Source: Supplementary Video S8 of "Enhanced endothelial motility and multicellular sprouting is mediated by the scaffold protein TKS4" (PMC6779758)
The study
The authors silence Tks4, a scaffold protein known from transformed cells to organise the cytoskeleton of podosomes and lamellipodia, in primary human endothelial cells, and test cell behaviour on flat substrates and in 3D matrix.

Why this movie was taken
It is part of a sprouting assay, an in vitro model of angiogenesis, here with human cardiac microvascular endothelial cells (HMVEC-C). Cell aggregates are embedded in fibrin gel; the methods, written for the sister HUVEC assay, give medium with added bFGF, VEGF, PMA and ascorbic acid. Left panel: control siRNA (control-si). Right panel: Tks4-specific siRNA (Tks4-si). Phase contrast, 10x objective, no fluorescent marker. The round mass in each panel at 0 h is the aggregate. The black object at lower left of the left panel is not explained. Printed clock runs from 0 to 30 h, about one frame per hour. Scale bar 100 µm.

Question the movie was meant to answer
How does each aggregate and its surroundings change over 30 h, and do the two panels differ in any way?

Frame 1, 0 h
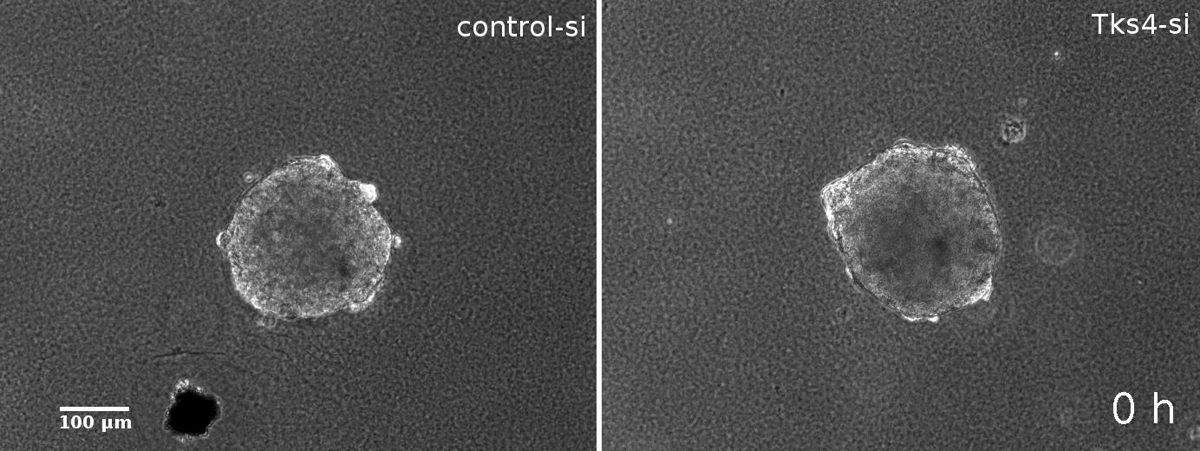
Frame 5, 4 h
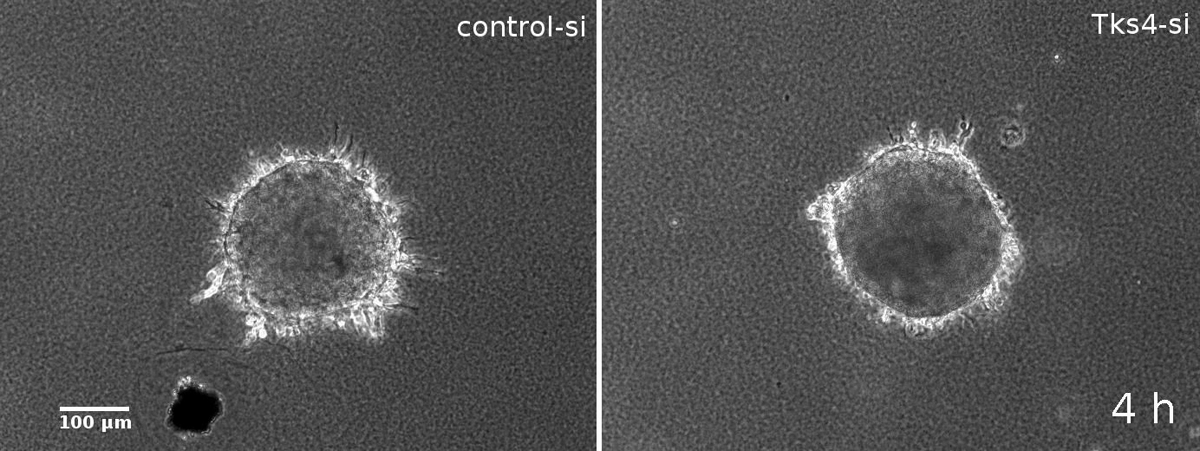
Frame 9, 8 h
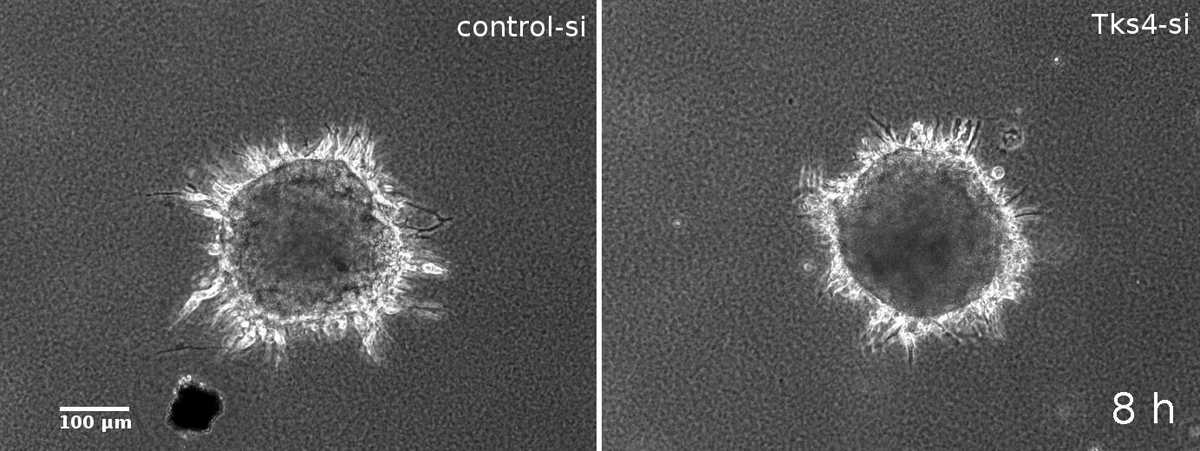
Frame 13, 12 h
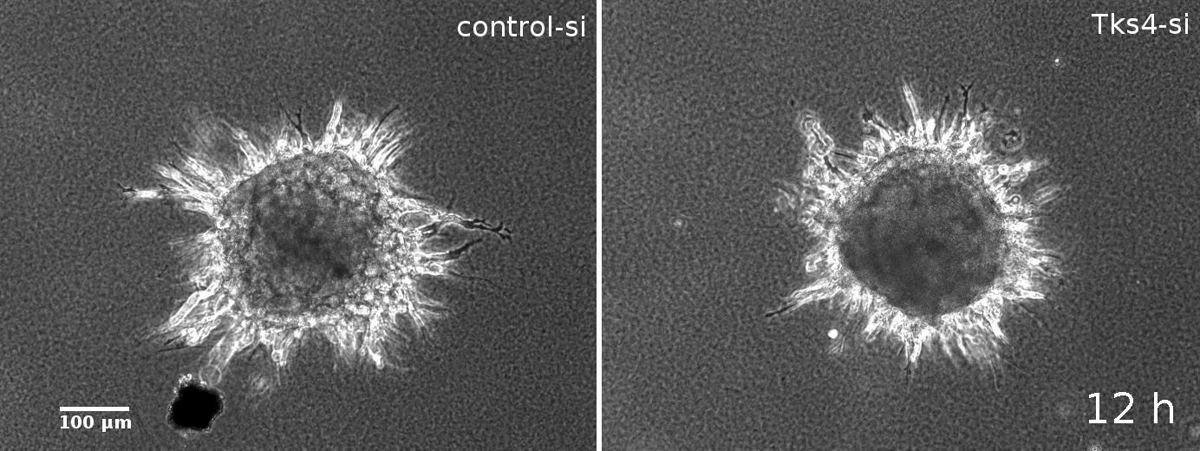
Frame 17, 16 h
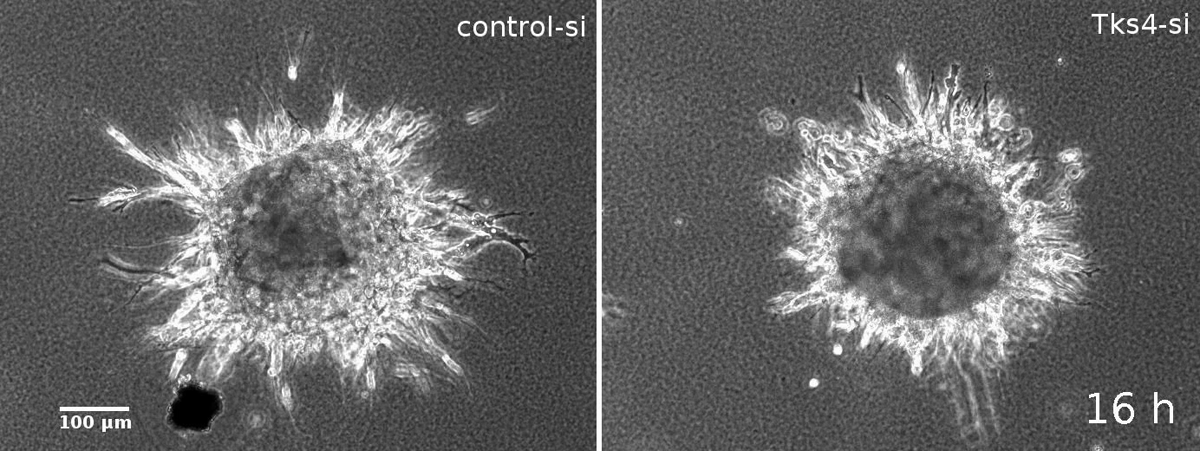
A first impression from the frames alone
A dark inner contour forms inside the control core hours before its outer cells become distinguishable. From about 6-7 h dark patches, then an arc roughly concentric with the surface, appear tens of micrometres inside the control rim. By 9-10 h the arc follows much of the upper core. Only at 11-13 h do the cells outside it resolve as separate rounded bodies, and this contour becomes the edge of the dense remnant. Inference: an outer shell of cells may mechanically separate from a more cohesive interior before it disperses, so dispersal could start at an internal interface and not as gradual shedding from the surface. No similar early contour is clear in the Tks4-si core, which fits its later persistence. A change of thickness or a phase halo at a slope could make the same line.

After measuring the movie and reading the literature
Dark ring inside blood-vessel cell clumps
In both control clumps of blood-vessel cells filmed, a broken dark ring appears inside the edge hours after sprouting starts; on one side of one clump the dense centre then moves away from the outer layer along that line, but whether the ring marks a real split or just a step in thickness is not settled.

A ball of endothelial cells in fibrin sends protrusions from its surface within 2-4 h. In the control ball of this movie a broken dark arc then appears inside it, at left from frame 7 and along the top from frame 8, and is gone as a line by frames 12-14. It lies a median 22 um inside the rim and is missing at the bottom. The same kind of arc, at frames 12-16, is present in the HUVEC control of the other sprouting movie: 2 of 2 control aggregates. Weaker partial arcs are present in both Tks4-silenced aggregates, so the claim that they lack it does not hold. The statistical test for the line has many positives elsewhere, so the identification leans on the eye.

Does the line mark a split between an outer shell and a cohesive core? What would prove it, stacks with junction and nuclear labels, does not exist here. What could be tested was motion. In the S7 control, on the left side, patches outside the line moved left by 2-6 px and patches inside moved right by 8-18 px over frames 14-20; in frames 4-10, before the line, they did not part in this way. The line sits between the two groups. This is about 30 um of parting, and it supports the first reader on that side of that aggregate.

It does not extend safely further. It is strong in 1 of 4 sectors of one aggregate; the S8 control gives only a hint at left from few tracks, and its core could not be tracked with closure. Tracks fail in the zone between the groups, so a cleft and a stretched, thinned zone look alike. An angular slip test was inconclusive. Outgrowth at the surface precedes the line, so dispersal does not start there.

A thickness step alone remains the main rival, as brightness already drops inward from the first frames. Focus was stable in S8 through frame 16 but less so later and in S7.

Tks4 dependence cannot be judged from one aggregate per condition, with the silenced ones larger from the start. The paper plots sprouts only and treats the aggregate as one disc. Cancer spheroids that shed cells around a core are in print; I found no early inner line described, in a limited search. Confocal stacks every 10 minutes from 4 to 20 h, with several aggregates of matched size, would decide.

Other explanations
1. Projected thickness edge only, with gradual loss of outer cells and no separate core motion: about 30%. For: a bright-outside, dark-inside step is there from frames 2-3 (16-22 grey levels); a core edge moves inward in 8 of 8 sectors of the S8 control and 6 of 8 of the S7 control, against 3 of 8 and 6 of 8 in Tks4-si (noisy, many values at the search limit). Against: opposite motion across the line in S7 control left.
2. Focus change or settling: about 10%. In S8 frames 1-16 the object edge (37-41) and dark-spot position are near constant, so not the cause of the line there; later changes may be. In S7 the sharpness of a debris edge falls from 35 to 27 by frame 21, so some focus change overlaps its contour. It would not by itself move core and shell in opposite directions.
3. Ring of dead cells or a true fluid cleft: about 5%, no marker.
4. Chance texture: about 5%; the z-test has many positives elsewhere.
Tks4 dependence: not testable, one aggregate per condition, silenced ones larger at the start (82 vs 79 um in S8, 96 vs 71 um in S7). S7 Tks4-si patches mostly stay within 4 px in three intervals, with one outlier of -7 from 3 tracks; S8 Tks4-si tracking is too noisy.

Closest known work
Nearest opened: PMC11665421 (passages): cancer spheroids in collagen partly disintegrate by 24 h, leaving an intact core surrounded by disseminated cells, linked to matrix-degrading enzymes. Same: outer dispersal around a remaining core. Differs: cancer cells; no inner dark line before dispersal in the passages read. What is left as new: an early inner line in endothelial aggregates, and parting of core and outer layer along it on one side of one aggregate.
PMC13768457 (opened): MDA-MB-231 cells progressively leave the core and form a halo; compaction there concerns peripheral clusters, not an inner ring.
PMC12442610, PMC12242829, PMC13639091, PMC11432887: abstract openings only; spheroid fluidity or migration area, no inner line in what I saw.
From memory only: endothelial spheroids with a differentiated surface and a dying centre; two searches did not return it.

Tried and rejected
My first report said there was no sign of slip and called the interpretation unsupported; patch tracking went against that and I withdraw it. The texture-correlation comparison was too weak to exclude slip. An angular slip test was inconclusive: discordant pairs across the line 9 of 22 (S8) and 12 of 27 (S7), but inside-inside pairs were as discordant, 6 of 15 and 13 of 25. My first report also read the inward move of the S7 left edge (+3 to -22 px, frames 15-21) as a receding front; the core spot moved 18 px the same way (x 299 to 317), so most of it is core displacement. First rim trace was wrong at early frames, redone. Blob count insensitive. Dark-core radius flat in S8 control, 91 to 61 um in S7 control. Sector edge search noisy. The deep core in S8 and parts of S7 could not be tracked reliably.

